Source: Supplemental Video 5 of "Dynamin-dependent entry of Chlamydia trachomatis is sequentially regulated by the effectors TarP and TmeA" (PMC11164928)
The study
The authors infect cultured cells with elementary bodies (EBs, the infectious form) of C. trachomatis serovar L2, film entry live, and test what the host GTPase dynamin 2 (Dyn2) and the bacterial effectors TarP and TmeA do in it.

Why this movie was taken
PI3K is one of the host signalling proteins linked to TarP, and wortmannin inhibits it. Cos7 cells expressing GFP-tagged wild-type Dyn2 (green) were infected with wild-type EBs ("CTL2 WT", red; the methods describe labelling with the dye CMTPX) at 20 per cell. Top row: mock-treated; bottom row: 40 nM wortmannin. Each row has three panels, apparently separate small fields; the paper does not say how they were chosen or aligned in time. Spinning disk confocal, 60x objective, one image every 20 s for 30 min. No clock or scale bar is visible; the file's frames may not match acquired images one to one.

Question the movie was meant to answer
Does inhibiting PI3K change Dyn2 at sites where wild-type EBs contact the cell, and if so how?

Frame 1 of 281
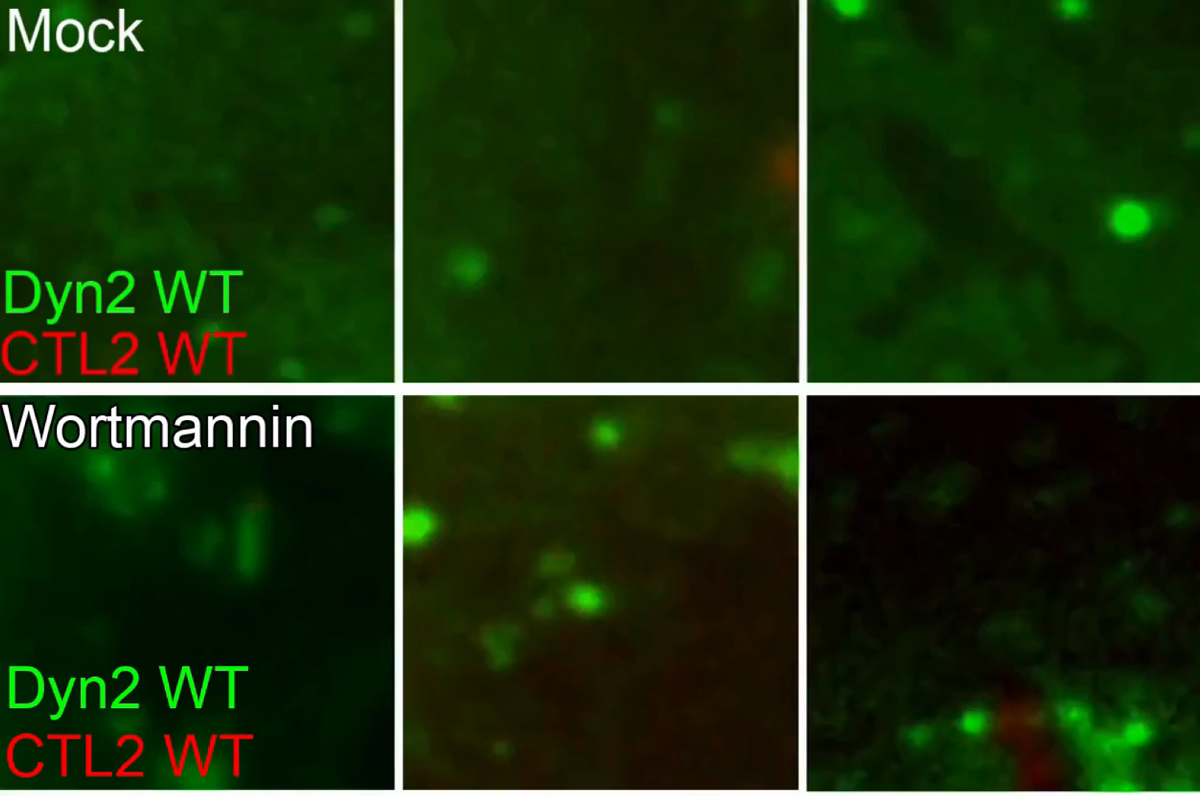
Each small field shows part of a Cos7 cell whose GFP-tagged Dyn2 reports where this GTPase gathers. Dynamin is known to assemble around the necks of budding membrane, including clathrin-coated pits, and to use GTP hydrolysis to help sever them. An attached *Chlamydia* EB injects effectors: in earlier work, phosphorylated TarP engages host signalling proteins, including PI3K, while TmeA activates N-WASP, and both promote Arp2/3-dependent actin assembly that helps the cell engulf the EB. Wortmannin blocks PI3K from making PIP3, so the comparison asks whether that lipid signal shapes Dyn2 arrival, amount or release at EBs.

At the start, Dyn2 is mostly diffuse in the mock cells, with scattered puncta that have no EB beside them; these are probably ordinary endocytic sites or other Dyn2-bearing membranes. The wortmannin-treated cells also hold bright puncta and larger patches, so Dyn2 can still cluster with the drug present. EB signal is scarce: a dim one lies at the edge of the middle mock field, and a blurred, elongated one in the third wortmannin field has Dyn2 puncta beside it but little overlap. No EB shows clear Dyn2 recruitment yet, and differing background brightness between cells, perhaps from expression level, makes each site's own change over time the safer measure.

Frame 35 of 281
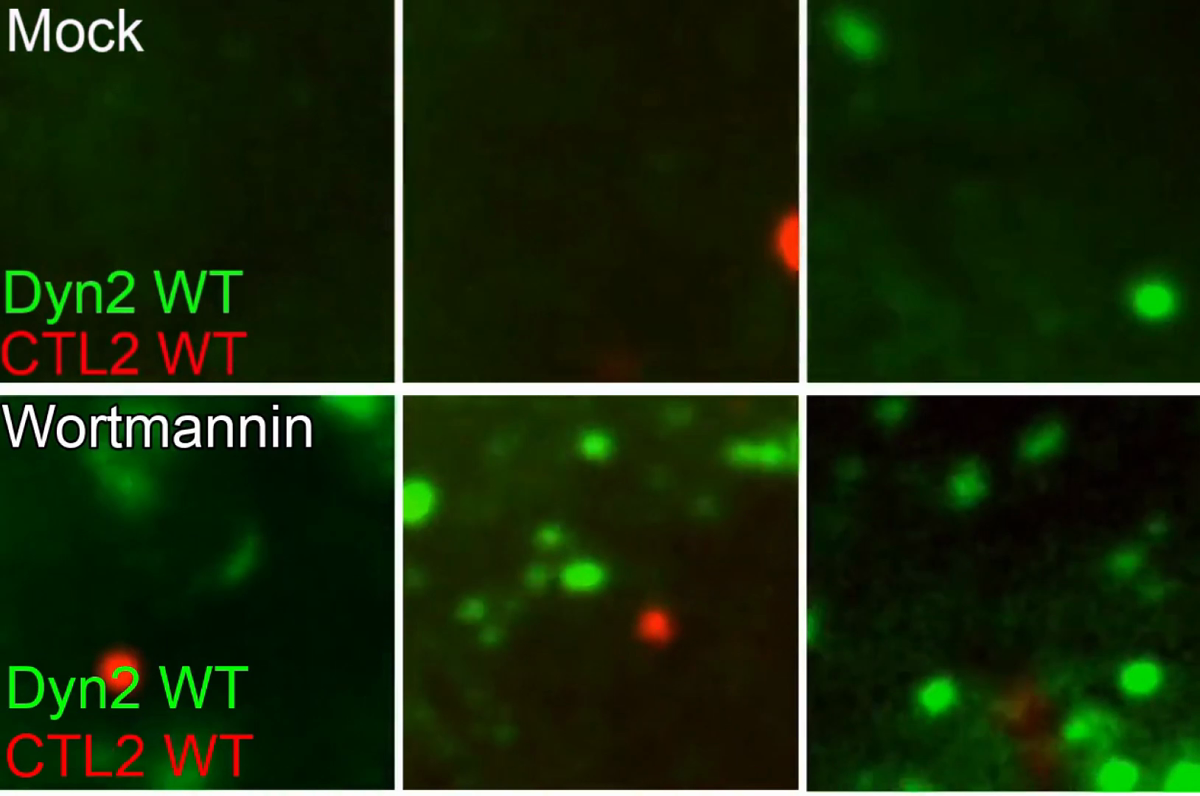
EBs are now settling on the cells, but Dyn2 has not yet answered at any of them. In the first two wortmannin fields, a compact EB appears and then stays nearly in place, as expected of a particle bound to the surface. In the middle mock field the dim edge signal disappears, and a much larger labelled body, more than twice the width of a single EB and probably a clump, arrives at that edge near frame 23. Blurred EB signals pass briefly through the first mock and third wortmannin fields, probably unattached particles drifting through the focal plane; the elongated blur seen there at the start stays, so it is not one of these. PI3K inhibition therefore has not stopped EBs from associating with cells. The EB in the middle wortmannin field has Dyn2 puncta nearby but none on it, so contact alone has not yet produced visible recruitment.

Dyn2 also turns over without EBs: in the third mock field a small punctum appears, moves toward a brighter one and is lost, by disassembly, merging or leaving focus. Clusters sharpen in the third wortmannin field while diffuse signal fades by nearly half in all three mock fields together; a shared change of focus or bleaching could explain that, so this is not yet a drug effect.

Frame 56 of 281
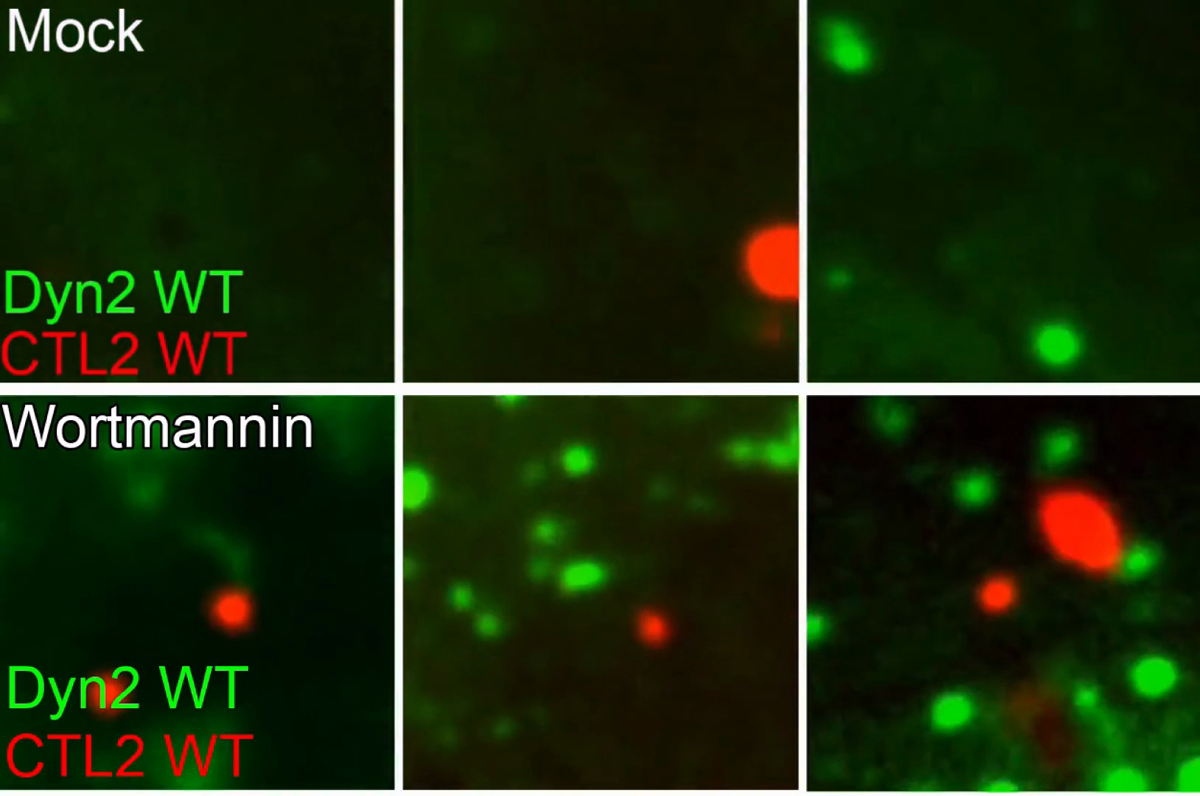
More EBs attach to wortmannin-treated cells without yet drawing in Dyn2, so binding again comes before any visible recruitment and does not appear to need PI3K activity. One EB lands in the first wortmannin field and another in the third, and both then stay almost still, probably held by surface receptors. The first sits against the end of a curved Dyn2-bearing structure, perhaps a membrane tubule or ruffle. That structure was there before the EB and does not brighten after contact, so this looks like chance proximity. The neighbouring EB dims, perhaps by leaving focus.

A much larger labelled body, perhaps an EB clump, has just reached the third wortmannin field beside existing Dyn2 clusters. Another crosses the first mock field briefly without attaching. The large mock signal edges further into its field and still lacks Dyn2. In the third mock field, a bright Dyn2 cluster travels with no EB beside it, as a Dyn2-coated vesicle might.

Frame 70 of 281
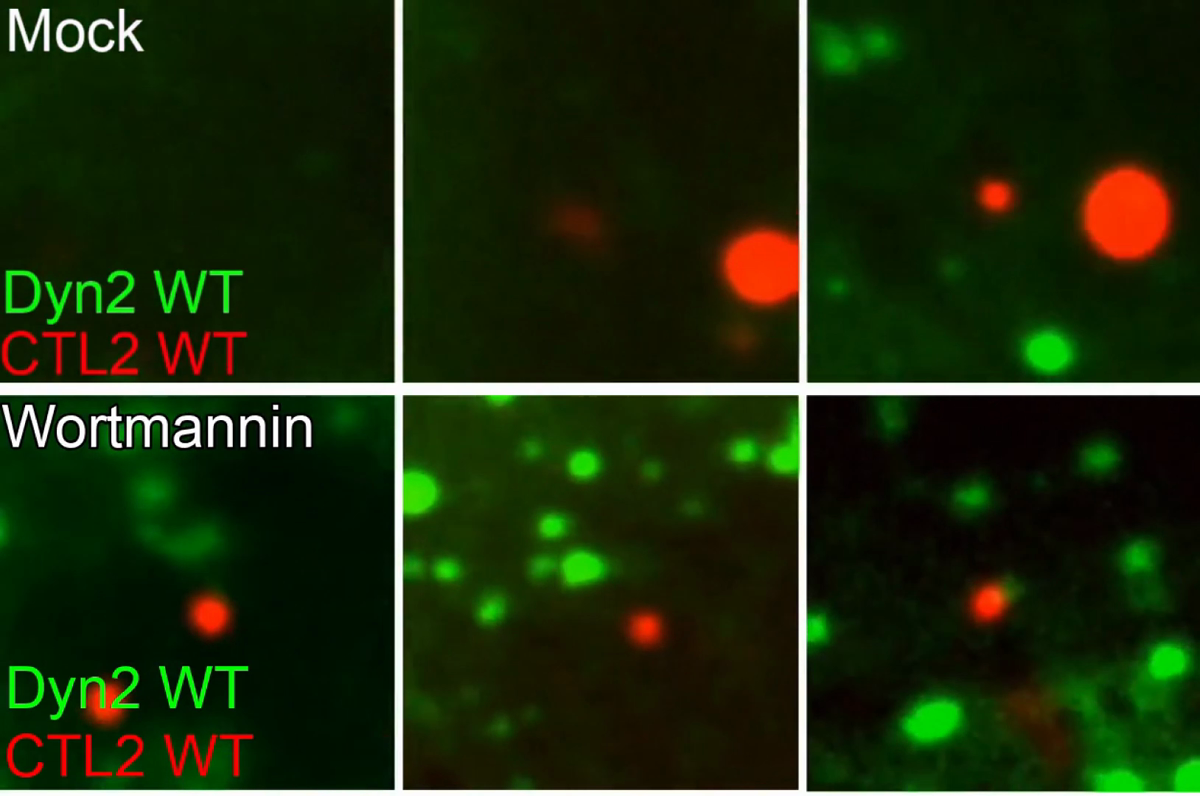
Dyn2 may now be making its first response to an EB, and it does so with PI3K inhibited. In the third wortmannin field, a faint Dyn2 signal appears against one side of the small bound EB and stays there, where there was none before. It is much weaker than neighbouring Dyn2 clusters. It could be early assembly at the membrane beginning to wrap the EB, or a passing vesicle; growth or loss at this site should tell which. The large body nearby left almost at once, so it was drifting, not attaching.

The Dyn2-bearing structure in the first wortmannin field bends and pulls away while its EB remains, which supports chance proximity.

In the third mock field an EB has landed and held its place, giving the mock row a compact bound particle to follow. It has no Dyn2 yet, but its contact is recent, so this is not evidence of a drug difference. A large labelled body has just appeared beside it.

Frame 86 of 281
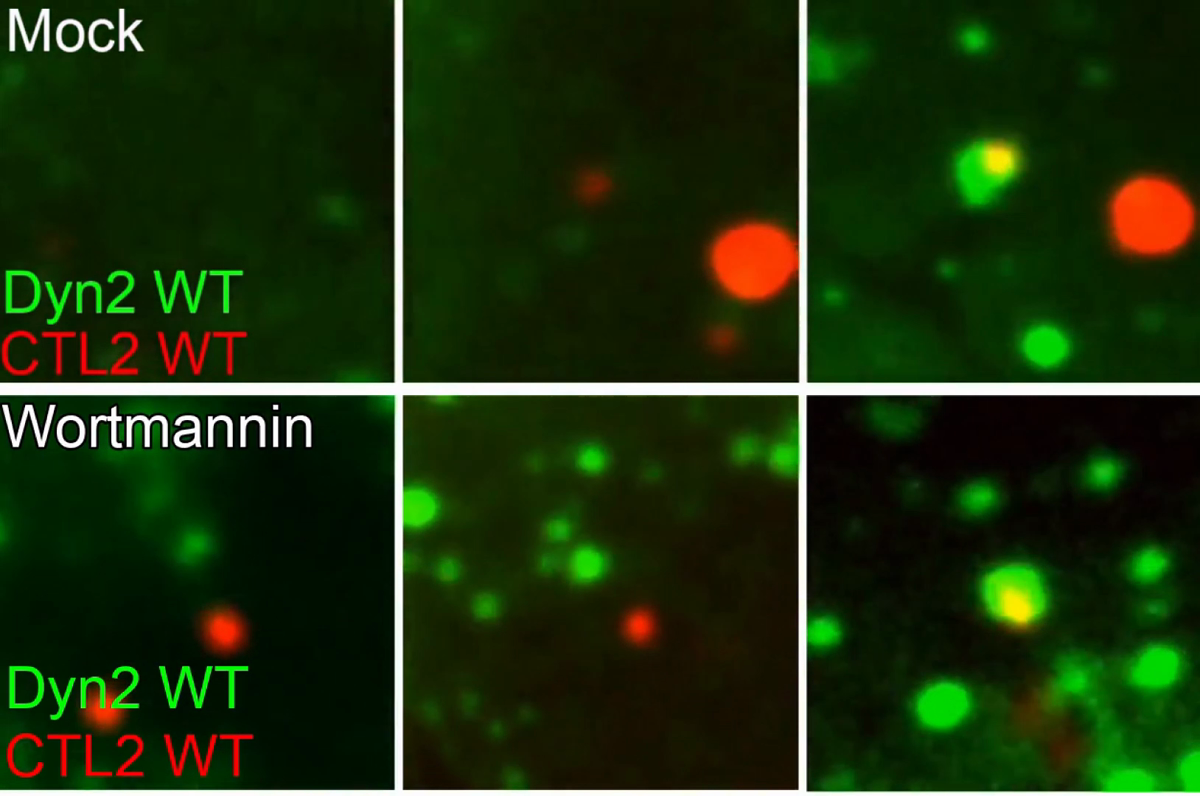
Dyn2 is now clearly recruited to one EB in each row, so strong recruitment can occur with wortmannin present. In the third wortmannin field, the faint signal grows in place, first on one side and then around much of the EB, until it rivals nearby clusters. This favours recruitment over the passing vesicle considered earlier. In the third mock field, Dyn2 appears at the bound EB soon after it lands and builds into a lobed, one-sided patch larger than most puncta there.

Both EBs waited without visible Dyn2, then gained it rapidly. Effector-driven actin and membrane remodelling probably created binding sites: Dyn2 can bind PI(4,5)P2, which does not require PI3K, and SH3-domain proteins on curved membrane. Neither patch has released yet, so entry is not shown.

The other bound EBs in wortmannin remain bare, so recruitment varies between EBs. One responder per row and near-saturated signals cannot show a difference in amount or speed.

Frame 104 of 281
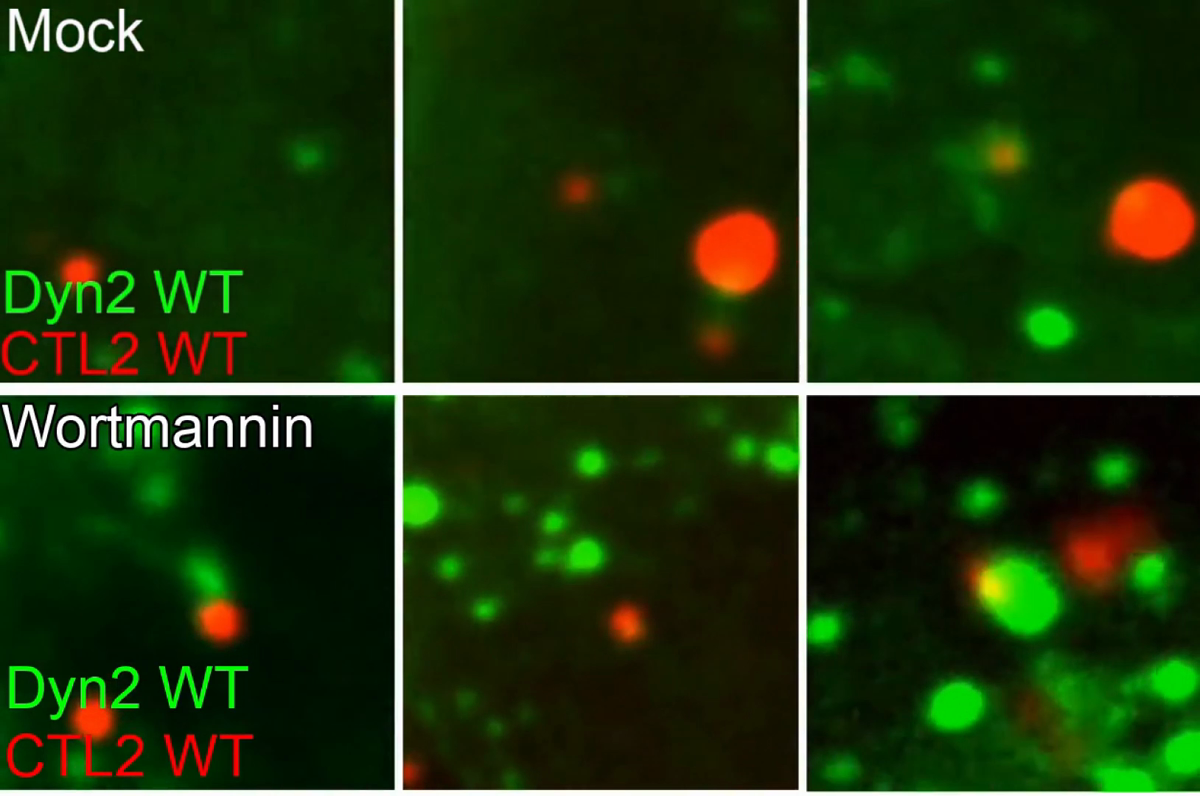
The two responding EBs now diverge: the mock cell releases its Dyn2, while the wortmannin-treated cell keeps and enlarges its patch. In the third mock field, the patch shrinks toward the EB and by about frame 95 leaves faint fragments, in roughly a minute if the file spans 30 minutes evenly. A nearby Dyn2 cluster stays bright, so bleaching or whole-field defocus is unlikely. Dynamin commonly disassembles after GTP hydrolysis and scission, and the EB dims too, so it may be moving inward; entry is still unproven.

In the third wortmannin field, EB signal fades within the growing patch, then appears at its edge, either the same EB shifting or another arriving. Without PI3K activity, Dyn2 may load but release slowly, though one pair cannot establish this.

In the first wortmannin field, a Dyn2-bearing structure extends back to its EB and brightens there, weakening my chance-proximity reading. The middle mock field's large body gains faint Dyn2 at one edge.

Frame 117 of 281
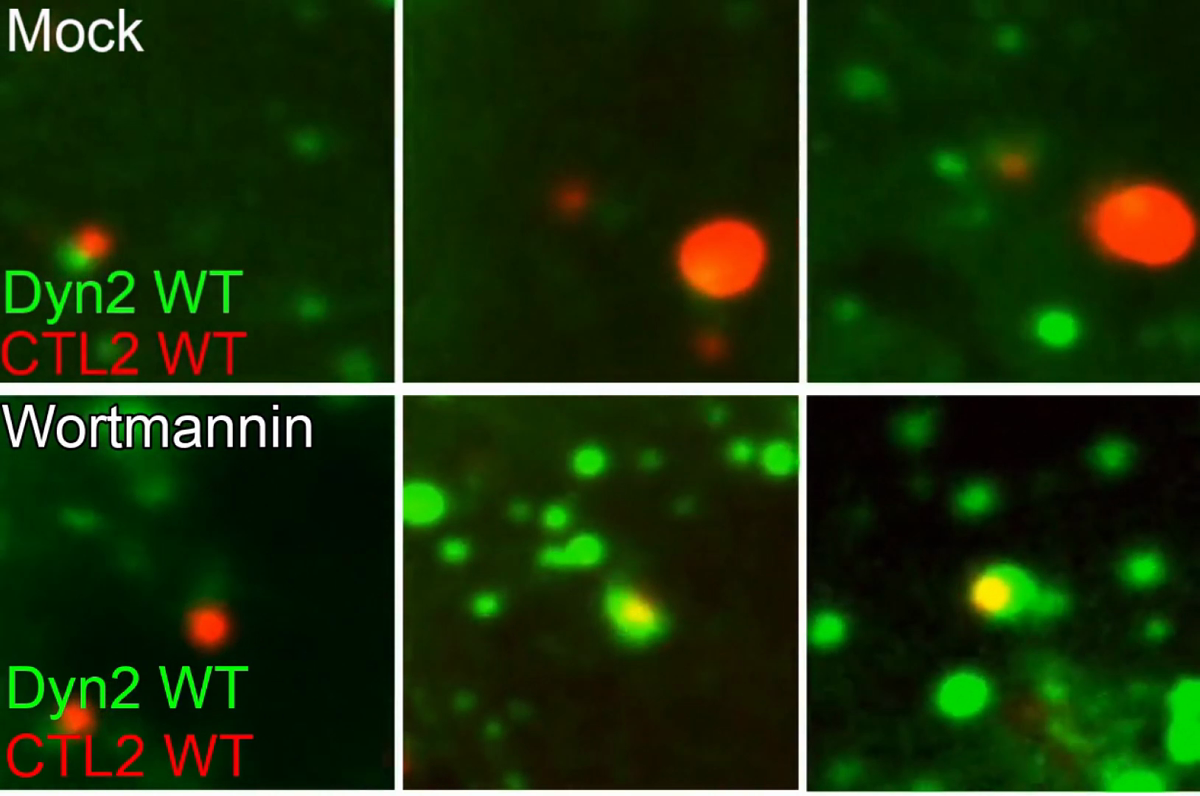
Dyn2 recruitment now begins at two more EBs, one in each row, so the response can still start with PI3K inhibited. In the middle wortmannin field, the EB that had stayed bare since its arrival gains Dyn2 on one side by about frame 105, and within roughly a minute the signal surrounds much of it. The long wait and quick build-up suggest a local trigger, probably effector-driven actin and membrane remodelling. In the first mock field, an EB that settled around frame 104 shows a small one-sided Dyn2 patch only around frame 115.

In the third wortmannin field, the large patch is finally shrinking: it narrows to a tail, then leaves a smaller patch beside the EB and a faint fragment. Neighbouring clusters stay bright, favouring real Dyn2 loss over defocus. Retention there was therefore prolonged, and release is still incomplete.

In the first wortmannin field, Dyn2 leaves the EB almost at once, so that contact was brief or incidental. At the middle mock field's large body, Dyn2 at the edge dips and then returns, so the host cell is still responding to that probable clump.

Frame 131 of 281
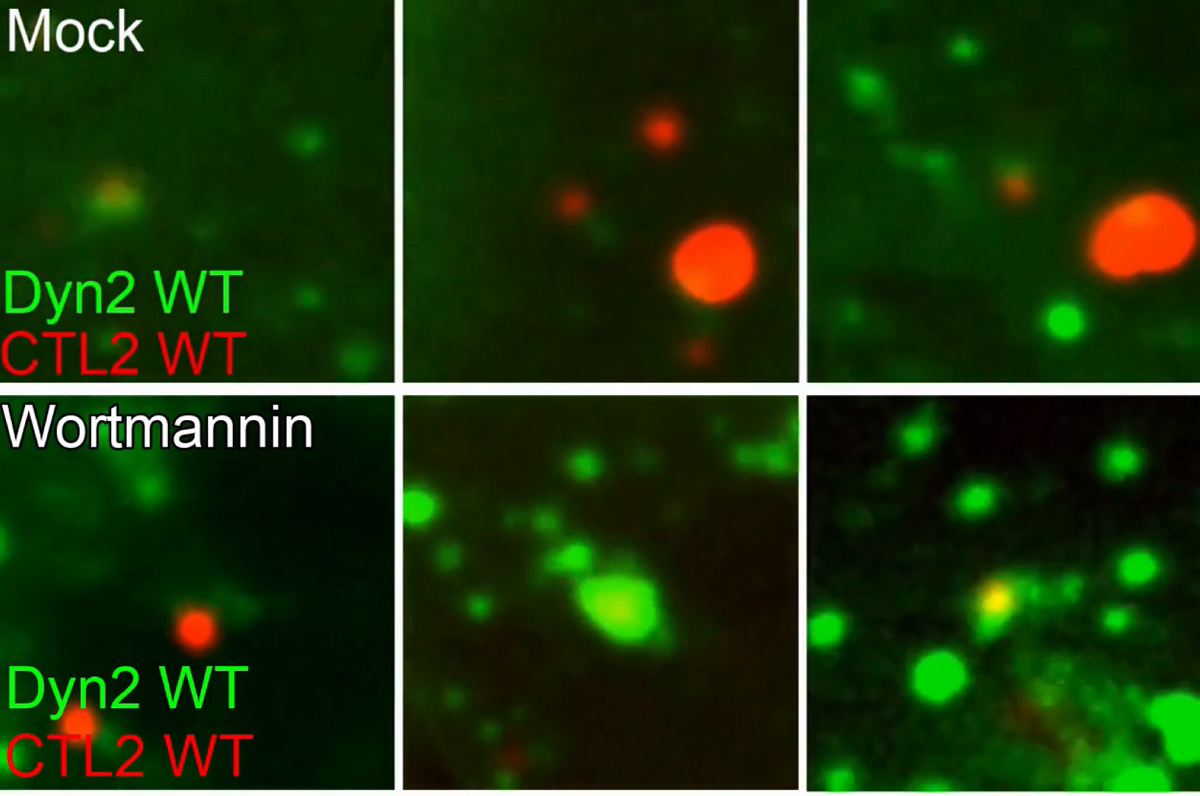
Mock-treated cells now show a second quick Dyn2 cycle, while a wortmannin-treated cell is still building its patch. In the first mock field, Dyn2 grows from a small one-sided cap into a patch larger than the EB by about frame 122, then collapses between frames 126 and 129, giving roughly a minute and a half from first signal to near-loss if the file spans 30 minutes evenly. The EB shifts and dims as Dyn2 loads while other mock EBs do not, so inward movement is possible; nearby Dyn2 puncta persist, arguing against whole-field defocus. The Dyn2 at the edge of the middle mock field's large body peaks around frames 119 to 121 and is fading fast by frame 131, another transient response.

In the middle wortmannin field, Dyn2 keeps accumulating until it engulfs the EB signal, almost three minutes after onset. In the third, the older patch breaks into fragments and a remnant at the EB. Release is therefore possible with PI3K inhibited, but prolonged retention now has support from two sites. Perhaps PIP3-dependent steps help complete membrane closure, as PI3K activity does for macropinosomes in macrophages (PMC8355319), or trigger Dyn2 disassembly.

The EBs in the first wortmannin field, and one newly settled in the middle mock field, remain without a Dyn2 patch.

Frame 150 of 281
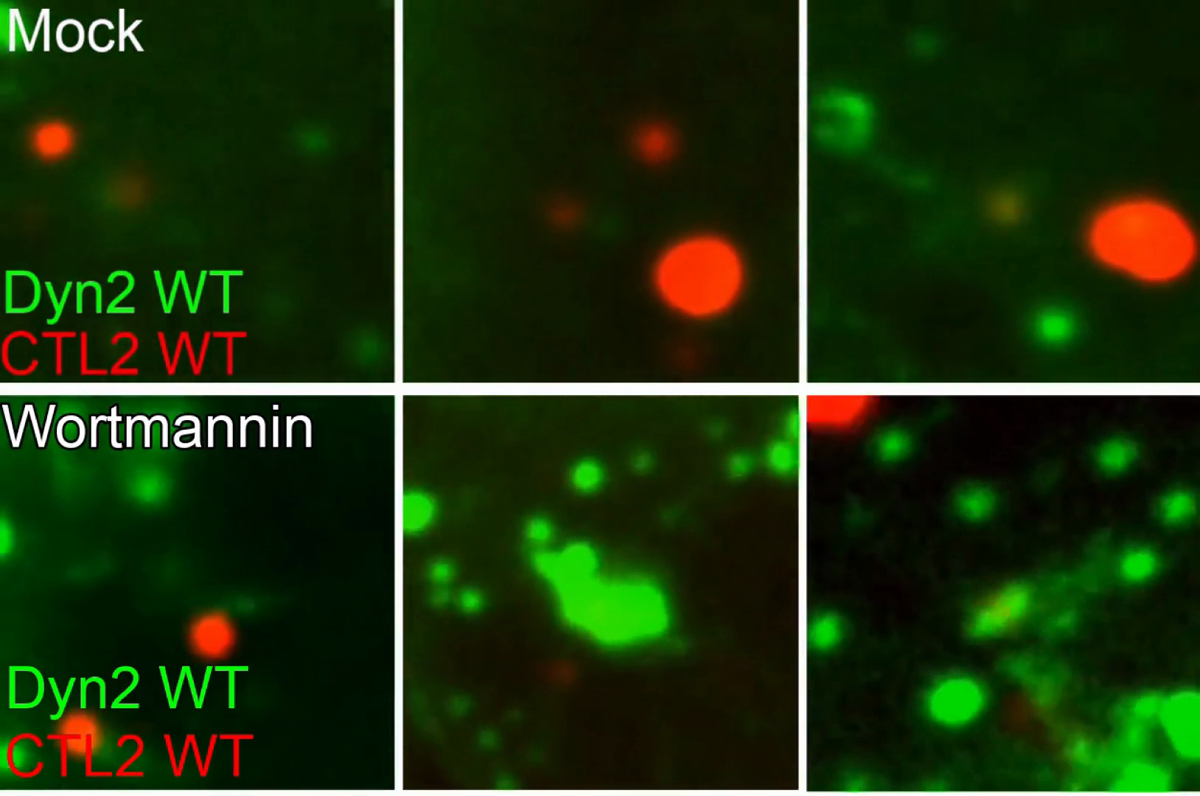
With PI3K inhibited, the host cells still hold Dyn2 at both responding EBs, while the mock cell has almost finished releasing it. In the first mock field, the residual Dyn2 fades to almost nothing. The EB dims too, but EBs in all three mock fields dim together near frame 138, so a shared focus shift explains much of that and it says little about entry. A fresh EB arrives nearby, still bare.

In the middle wortmannin field, the Dyn2 patch expands and joins neighbouring clusters into an irregular mass that hides the EB, nearly five minutes after onset. Nearby puncta sharpen during the main jump, so refocusing may add to its brightness, but not readily to its new shape. Dyn2-coated membrane may be accumulating there without completing scission, or vesicles may be gathering.

In the third, Dyn2 stays on the dimming, elongating EB signal, and a patchy strand links it to a neighbouring cluster, perhaps tubulated membrane. The earlier release has therefore stalled rather than finished.

The third mock cell reshapes a Dyn2 cluster into a ring without an EB, perhaps a macropinosome or endosome. The bound EBs in the first wortmannin field remain bare.

